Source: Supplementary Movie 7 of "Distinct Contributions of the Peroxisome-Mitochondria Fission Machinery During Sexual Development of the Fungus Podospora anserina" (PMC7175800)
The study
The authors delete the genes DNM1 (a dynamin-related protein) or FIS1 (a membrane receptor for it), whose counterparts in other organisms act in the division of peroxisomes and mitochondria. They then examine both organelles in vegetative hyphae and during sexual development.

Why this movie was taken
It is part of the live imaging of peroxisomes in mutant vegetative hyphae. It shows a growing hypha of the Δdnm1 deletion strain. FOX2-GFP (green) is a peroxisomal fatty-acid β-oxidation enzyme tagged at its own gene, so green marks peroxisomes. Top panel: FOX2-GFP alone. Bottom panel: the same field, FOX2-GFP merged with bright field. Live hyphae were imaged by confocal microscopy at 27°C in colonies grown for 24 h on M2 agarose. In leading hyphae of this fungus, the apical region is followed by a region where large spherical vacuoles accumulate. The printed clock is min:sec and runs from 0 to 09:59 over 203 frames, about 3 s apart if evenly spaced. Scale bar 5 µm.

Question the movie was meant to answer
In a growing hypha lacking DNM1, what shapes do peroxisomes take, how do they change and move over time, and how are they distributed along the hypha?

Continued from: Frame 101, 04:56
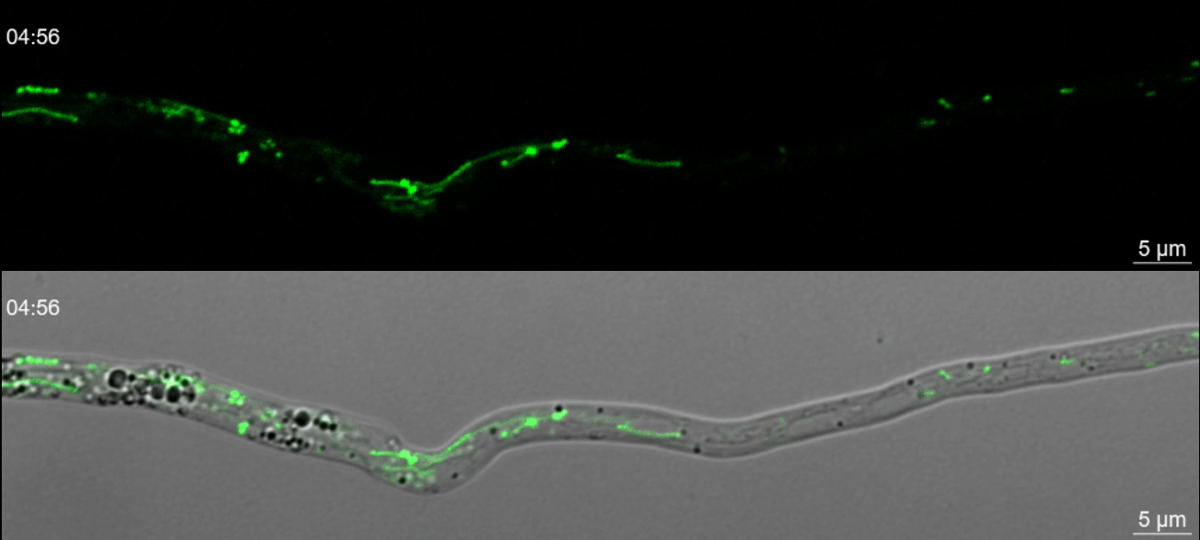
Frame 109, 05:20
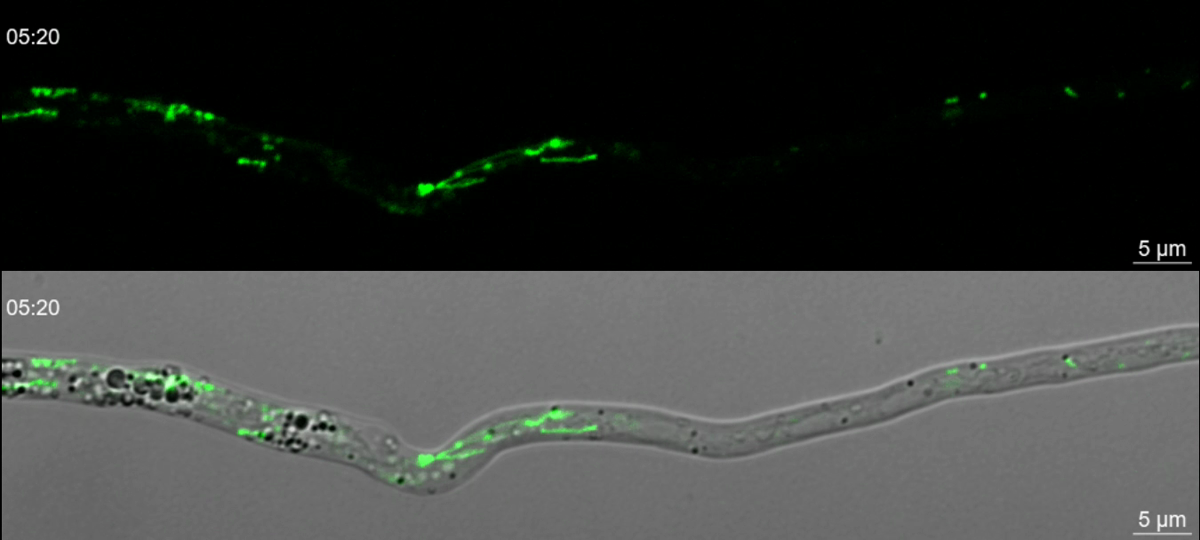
The seeding of the empty stretch is now fully reversed: the exported peroxisome rejoins the dense group it came from. It first drifts rearward about 2 µm, waits, then between 05:11 and 05:17 runs about 6 µm (roughly 1 µm/s), changing from wavy to straight, as expected if motors pull its rear end. It lies parallel to the front piece with a visible gap between them, then slips forward slightly. This suggests that the dense mass is at least partly a bundle of separate peroxisomes, and that side-by-side contact need not mean fusion. Peroxisome-poor cytoplasm ahead now spans about 30 µm, holding only faint puncta.

At the bend, the clump's two rearward tubules make a fork, then retract about 4 µm between 05:08 and 05:20 into a compact bright body. A side tubule reaches forward by 05:05, withdraws, and extends again to roughly 5 µm alongside the bridge, which turns beaded once more.

One subapical peroxisome advances about 2 µm; the others barely move, apart from a faint one that probably ran rearward.

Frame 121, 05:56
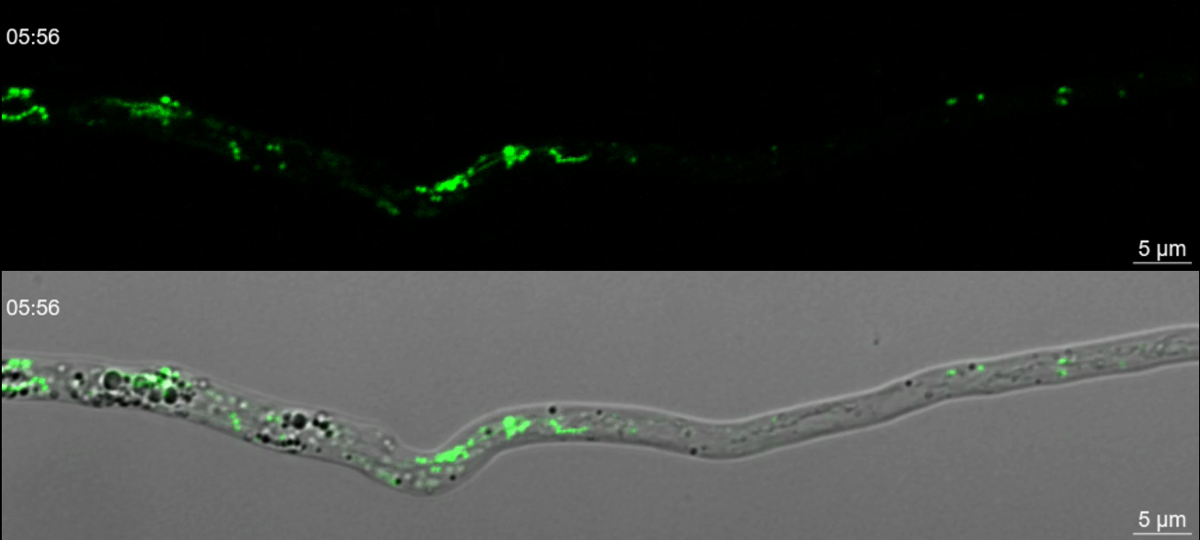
The two ends of the bridge draw together, so the unsevered peroxisomes condense around the bend rather than spread. The front body drifts rearward almost 4 µm, at only about 0.1 µm/s, while the rear body shifts back and forth and ends 2 µm further forward; the distance between them falls from about 11 to 5 µm. Several parallel strands appear in the bridge at 05:26, supporting a bundle or a looped tubule. Thin tubules still probe: one reaches rearward about 3–4 µm by 05:35 and then retracts, while the forward side tubule extends again by 05:50 and is gone by 05:56.

The returned peroxisome stays behind when the front body leaves, its straight rod becoming wavy, hooked and shorter. Its side-by-side contact was therefore not lasting fusion.

Near the tip, a small peroxisome probably runs forward about 9 µm, at up to 0.7 µm/s, and stops beside another by 05:44. Long-range transport thus works without DNM1; bulk and entanglement may limit the larger ones.

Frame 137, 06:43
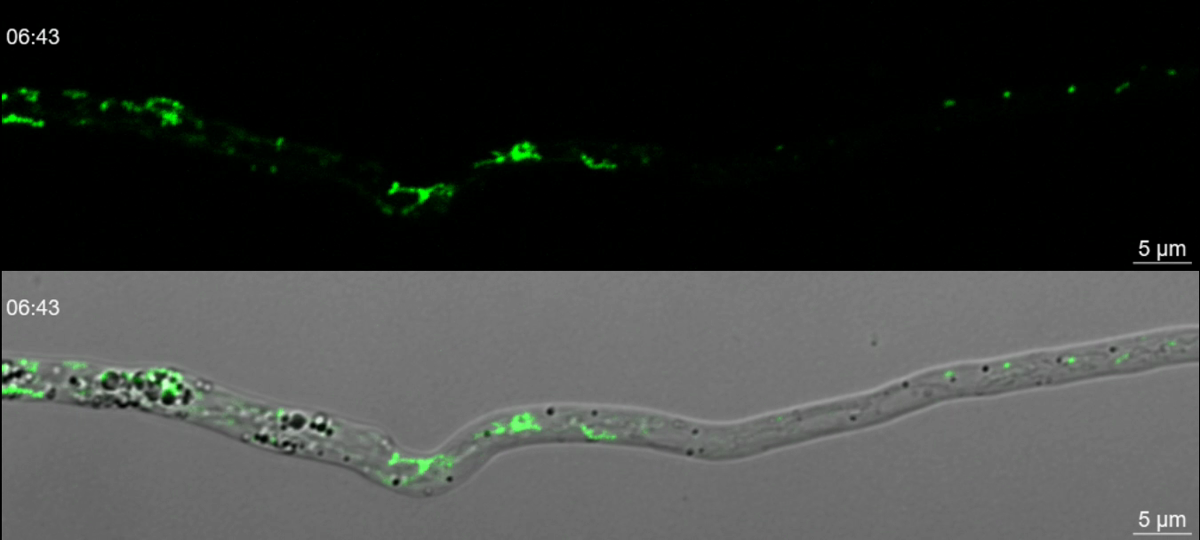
The condensation around the bend reverses, and the bridge there comes apart again. The rear body drifts about 2.5 µm rearward by 06:19 and throws an arm further back, while the front body holds nearly still. The parallel strands linking them overlap until 06:19, but by 06:28 a gap of 2–3 µm has opened and it persists. The strands' slipping apart favours separate tubules sliding over breakage, though neither is proven. The rear body then stays put as three arms radiate from one junction, either a branched uncut organelle or crossing tubules, probably held by opposing pulls.

The front group sends out thin forward tubules around 06:04 and 06:28, each withdrawn within seconds. The returned peroxisome folds into a clump, reopens and ends about 2.5 µm further forward, still short of the empty stretch.

Near the tip, a close pair parts between 06:10 and 06:19, and one member probably advances 4–5 µm by 06:28. They were already partly resolved, so this need not be division. Small peroxisomes now sit 4–6 µm apart: the mobile ones can be spaced out without DNM1, while the bulk remains behind.

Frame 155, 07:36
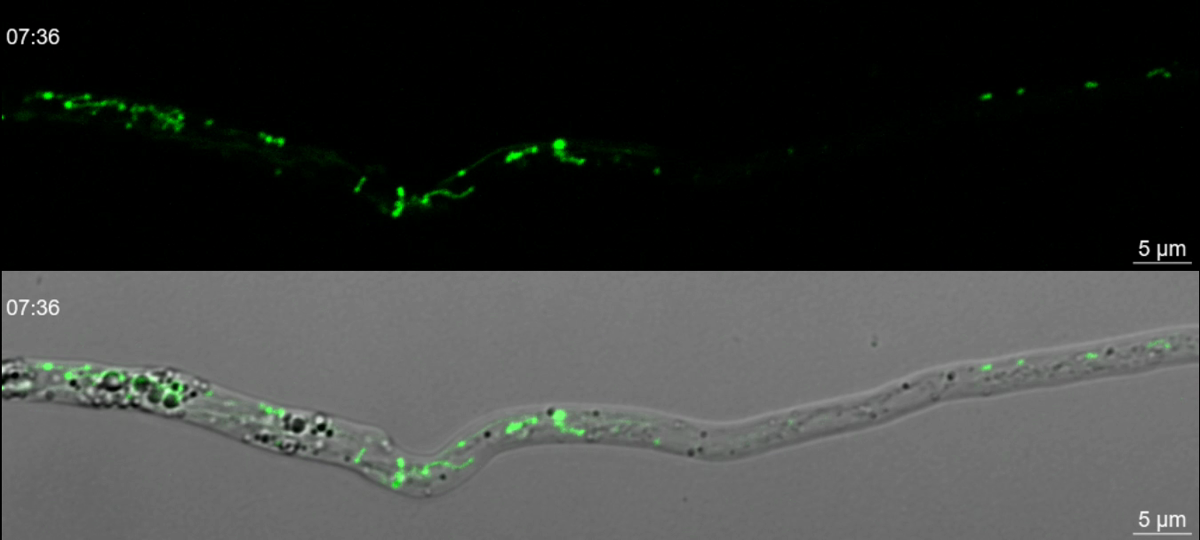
The clump at the bend loosens into several peroxisomes or tubules, which supports the bundle interpretation. After stretching into beads and compacting, it sends a tubule forward by 07:28. By 07:36 it has resolved into an upright beaded row, a wavy tubule about 4 µm long and a short rod about 3 µm behind. Faint connections may remain. A bridge to the front body appears at 07:01, is lost by 07:10, and is replaced by a thin strand with a bead on it by 07:36: again reversible contact, with no proof of fusion. The front body becomes beaded, and one bead swells into a bright sphere, probably as lumen and membrane gather there.

Among the probable lipid droplets, the clump opens into a beaded thread reaching several µm rearward after 07:10, perhaps joined by peroxisomes from behind, while the straight rod withdraws out of view.

The subapical peroxisomes advance about 1–3 µm as the returned peroxisome draws back, so the nearly empty stretch widens from about 29 to 35 µm.

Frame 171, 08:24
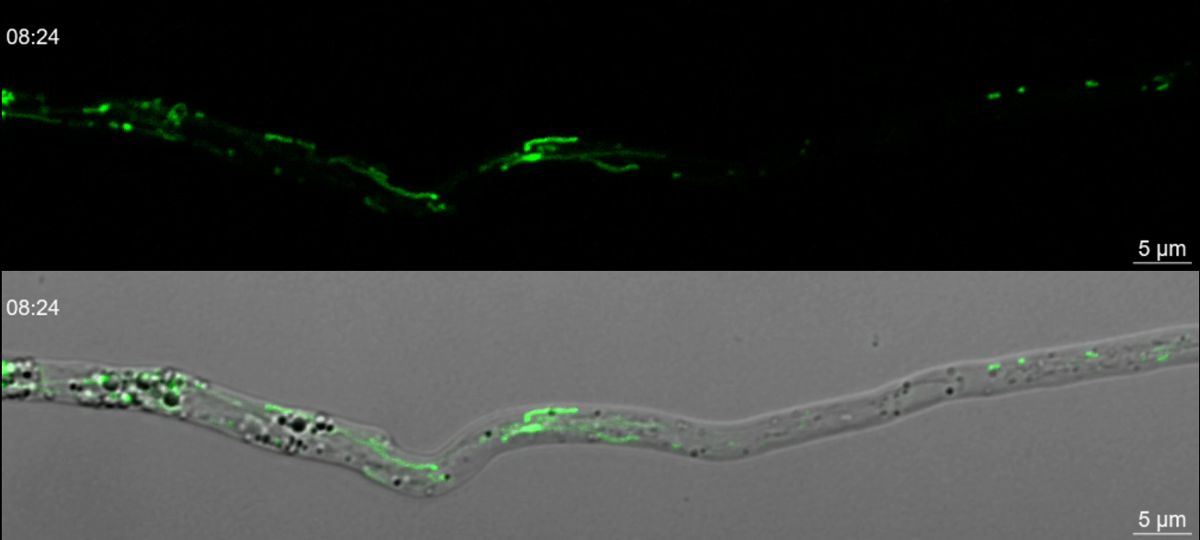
Peroxisomes at the bend regroup within seconds from separate pieces into a long line, which suggests reversible alignment rather than stable fusion. The upright row and wavy tubule overlap in a tight group by 07:45. A tubule then extends rearward about 3 µm in 6 s, so that by 07:51 a nearly unbroken line of roughly 15 µm runs to the front body. By 08:00 that bridge has gone, leaving a smooth rod about 8 µm long. The rod frays into prongs at its front by 08:09 and resolves into parallel strands by 08:15, so it was probably a bundle or a folded tubule. It then lengthens rearward again, presumably pulled by motors.

The front body's bright sphere is gone by 07:45, replaced by beaded tubules, so that swelling was probably transient. By 08:15 a wavy tubule lies forward of the rest, narrowing the nearly empty stretch to about 31 µm. The small subapical peroxisomes move less than 1 µm. Among the spherical bodies further back, long parallel threads reappear, and one peroxisome curls into a ring. These bodies are probably lipid droplets [PMC12427119], a possible source of fatty acids for β-oxidation, but the ring lies beside the largest one rather than clearly around it.

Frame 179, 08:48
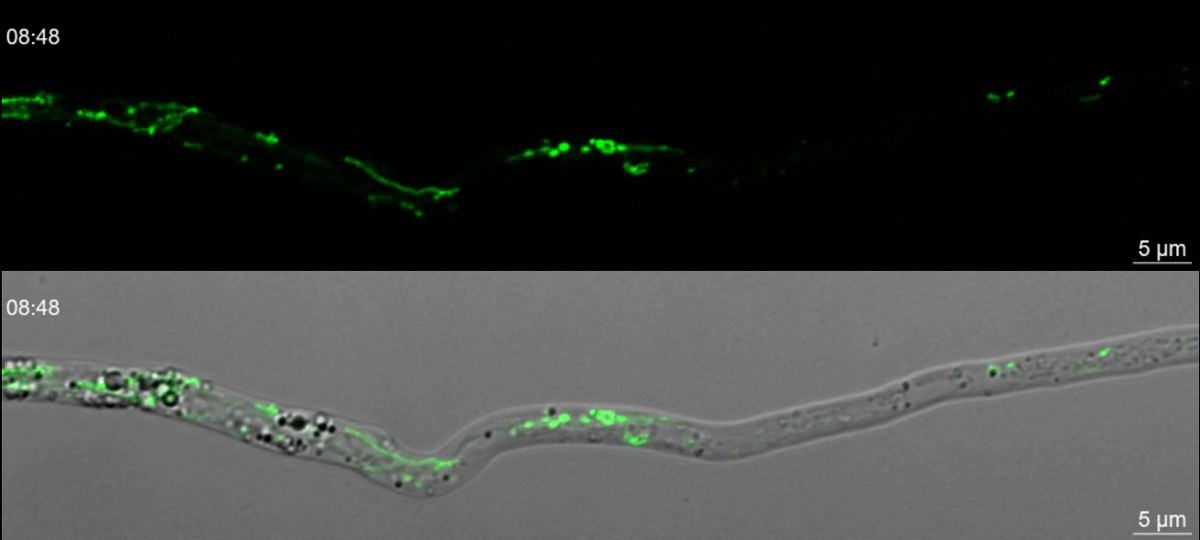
The elongated peroxisomes ahead of the bend go back from tubules to beads without spreading. They are smooth parallel rods until 08:39, but by 08:48 they form swollen bodies, some around a tiny ring, with a thin tubule reaching a few µm ahead. Such rapid beading fits lumen collecting between constrictions that are never cut; rods folding up or rotating in depth would look similar.

The wavy tubule in front straightens as its leading end advances about 2 µm by 08:33. Its front then stalls while its rear catches up, folding it into a hook about 2 µm long, probably because forward pull slackened. Behind the bend, the 9–10 µm thread kinks, smooths and gains about 1 µm forward, but a gap of about 4 µm remains.

Among the spherical bodies further back, the ring gives way to larger loops whose tubules run along the edges of those bodies, so these probable lipid droplets may shape the tubules as obstacles or as contact partners; in yeast, peroxisomes do make contacts with lipid droplets [PMC8640217]. Near the tip, one small peroxisome probably runs rearward 4–5 µm between 08:45 and 08:48, yet the stretch behind the subapical group stays nearly empty.

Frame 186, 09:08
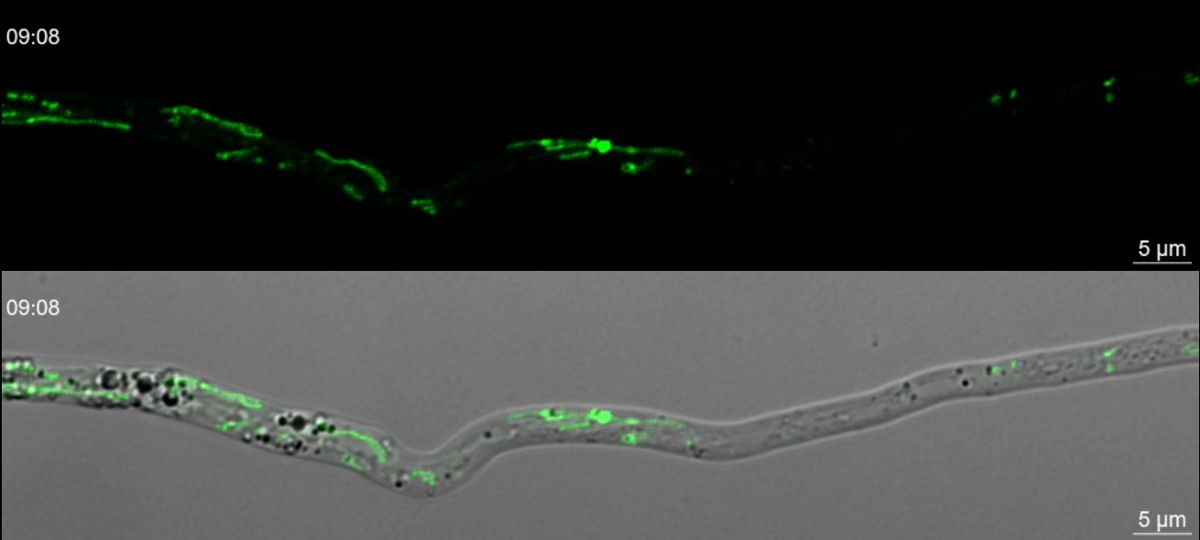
Peroxisome tubules at the bend are now pulled rearward, widening the break from those ahead. The thread behind the bend kinks until 08:59. By 09:05 its rear end has run back about 5 µm, close to 1 µm/s, and its front has left the bend, so the organelle is probably hauled as a whole by motors at its rear. By 09:08 it is shorter and hooked, and roughly 10 µm from the front body, with only short rods between.

Among the probable lipid droplets, loops give way by 09:05 to a beaded line about 15 µm long. Three seconds later a smooth rod of about 11 µm remains, and a short piece lies roughly 7 µm ahead. Tension may have broken a tubule, or aligned peroxisomes slid apart.

The front body's swellings seem to merge into one bright sphere on a tubule, perhaps lumen pooling again. Its forward tubule probes by 08:59, then withdraws. The two foremost subapical peroxisomes come side by side, and the empty stretch stays unfilled.

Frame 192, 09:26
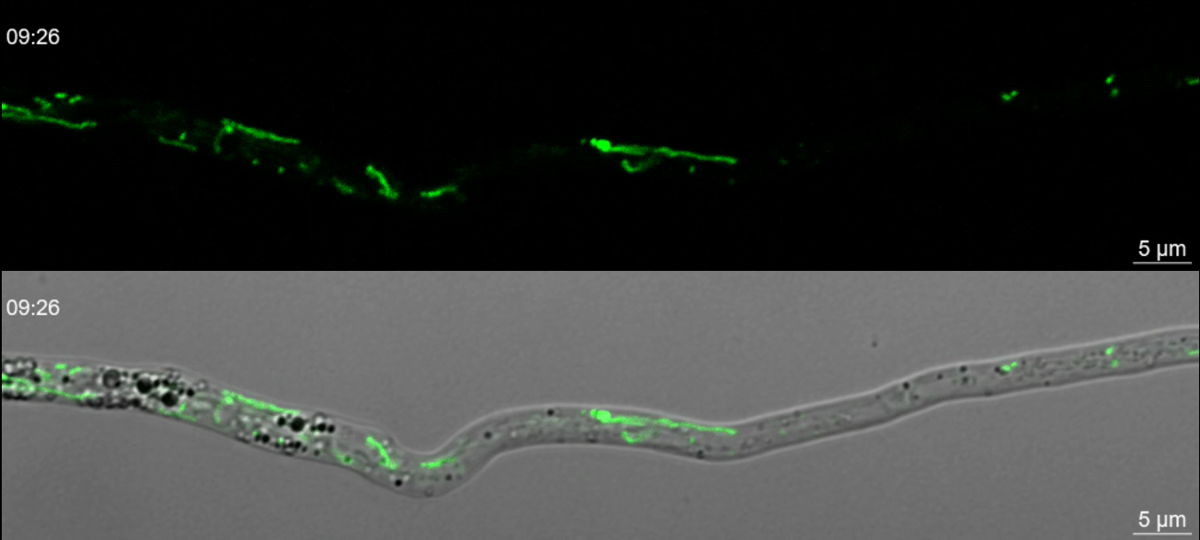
A tubule runs forward from, or past, a swollen peroxisome ahead of the bend that itself stays put. From 09:11 to 09:23 the tubule's front end advances about 6 µm (0.5 µm/s) into the empty stretch, then slips back about 1.5 µm. Meanwhile the rear arm shortens by more than 7 µm, passing through a narrow loop at 09:17, and the sphere hardly moves. Membrane could be fed through an anchored swelling under forward pull, or a separate tubule could be sliding past it; these frames do not decide.

Among the probable lipid droplets, a beaded line becomes a smooth rod about 8 µm long, detached by 09:20. It then runs rearward about 7 µm in 6 s without clearly shortening, as expected if motors haul it whole. A neighbouring thread gathers into a clump and redraws as a hooked rod.

The thread behind the bend moves forward to touch short rods there by 09:20–09:23, but a gap of about 2 µm reopens. The small subapical peroxisomes barely move, so the far side of the empty stretch stays unseeded.

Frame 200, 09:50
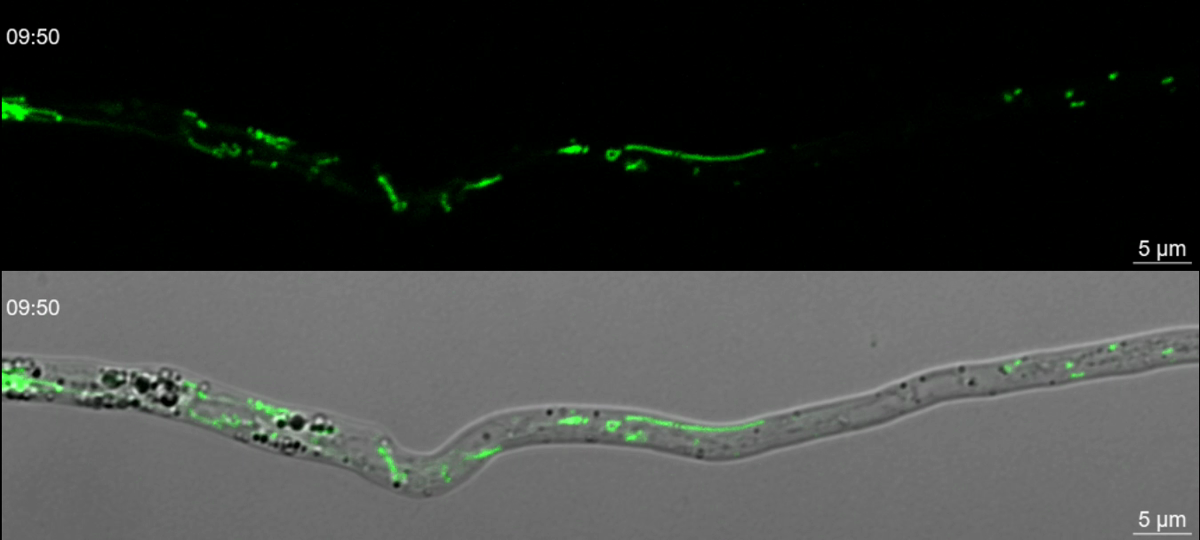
The swollen peroxisome ahead of the bend and the tubule that seemed to pass through it come apart, so they were probably two organelles sliding past each other, though a thin neck could have snapped. The tubule's front slips back by 09:29, then jumps about 6 µm in the 3 s before 09:35 (about 2 µm/s), withdraws about 4 µm by 09:41 and creeps forward again. A gap behind it shows by 09:38. By 09:50 the swollen body lies about 2 µm further back, leaving a tiny ring behind the roughly 12 µm tubule, as if motors pulled each separately.

A rod at the bend runs forward about 5 µm by 09:35, leaving a small piece. Among the probable lipid droplets, threads gather into a bright clump. By 09:50 a faint strand of about 10 µm spans from it to beaded tubules moving forward, perhaps a stretched link.

Near the tip, one of the side-by-side pair probably moves back about 4 µm by 09:35, so their contact was not fusion. Beside it arrives a short rod, probably the one seen nearer the tip 3 s before, which would have run about 7 µm rearward at over 2 µm/s. Small units can thus travel fast and far, but the empty stretch still spans about 20 µm.

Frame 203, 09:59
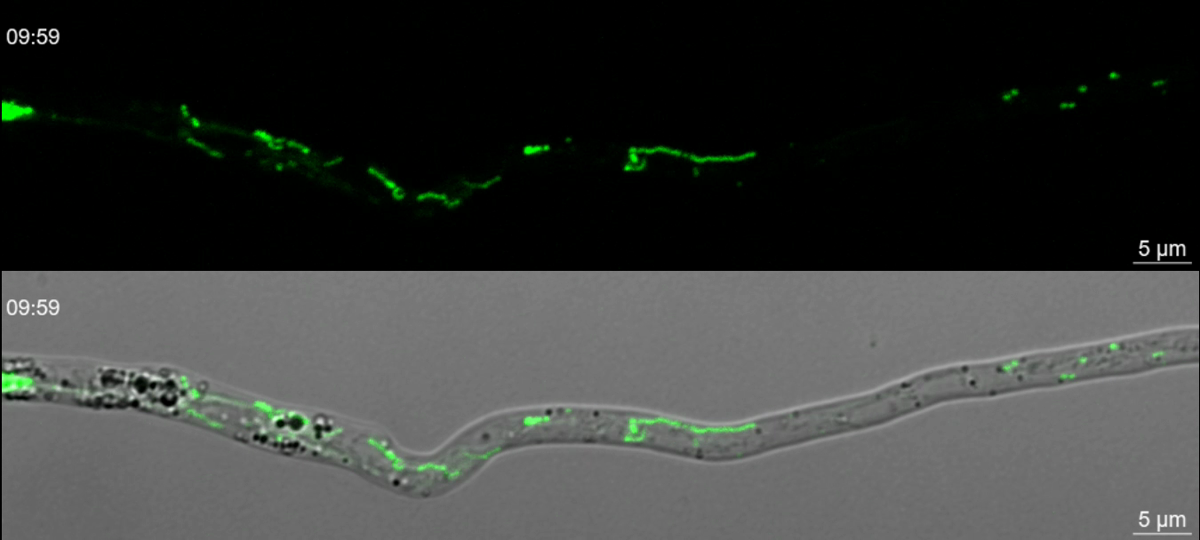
Peroxisomes lacking DNM1 keep parting and regrouping to the end, with no lasting spread forward. The swollen body ahead of the bend jumps about 3 µm rearward by 09:53, near 1 µm/s, then stops, leaving a small peroxisome in the widened gap. The tubule ahead does not follow, but kinks, hooks at its rear and slips back by under 1 µm, as if slack. This supports two separate organelles sliding apart.

At the bend, a rod briefly forks at 09:53. By 09:56 a tubule of about 3.5 µm lies just ahead of it: the branch may have detached, or the short piece there elongated rearward. Among the probable lipid droplets, the clump draws in its forward tubules and the faint strand is largely lost.

Small subapical peroxisomes barely move, and about 21 µm of nearly empty cytoplasm remains. Transport therefore persists without DNM1, but lengthened, clustered peroxisomes shuttle locally and distribute poorly, probably because too few small, portable units are made. Without a wild-type hypha here, that link remains an inference.

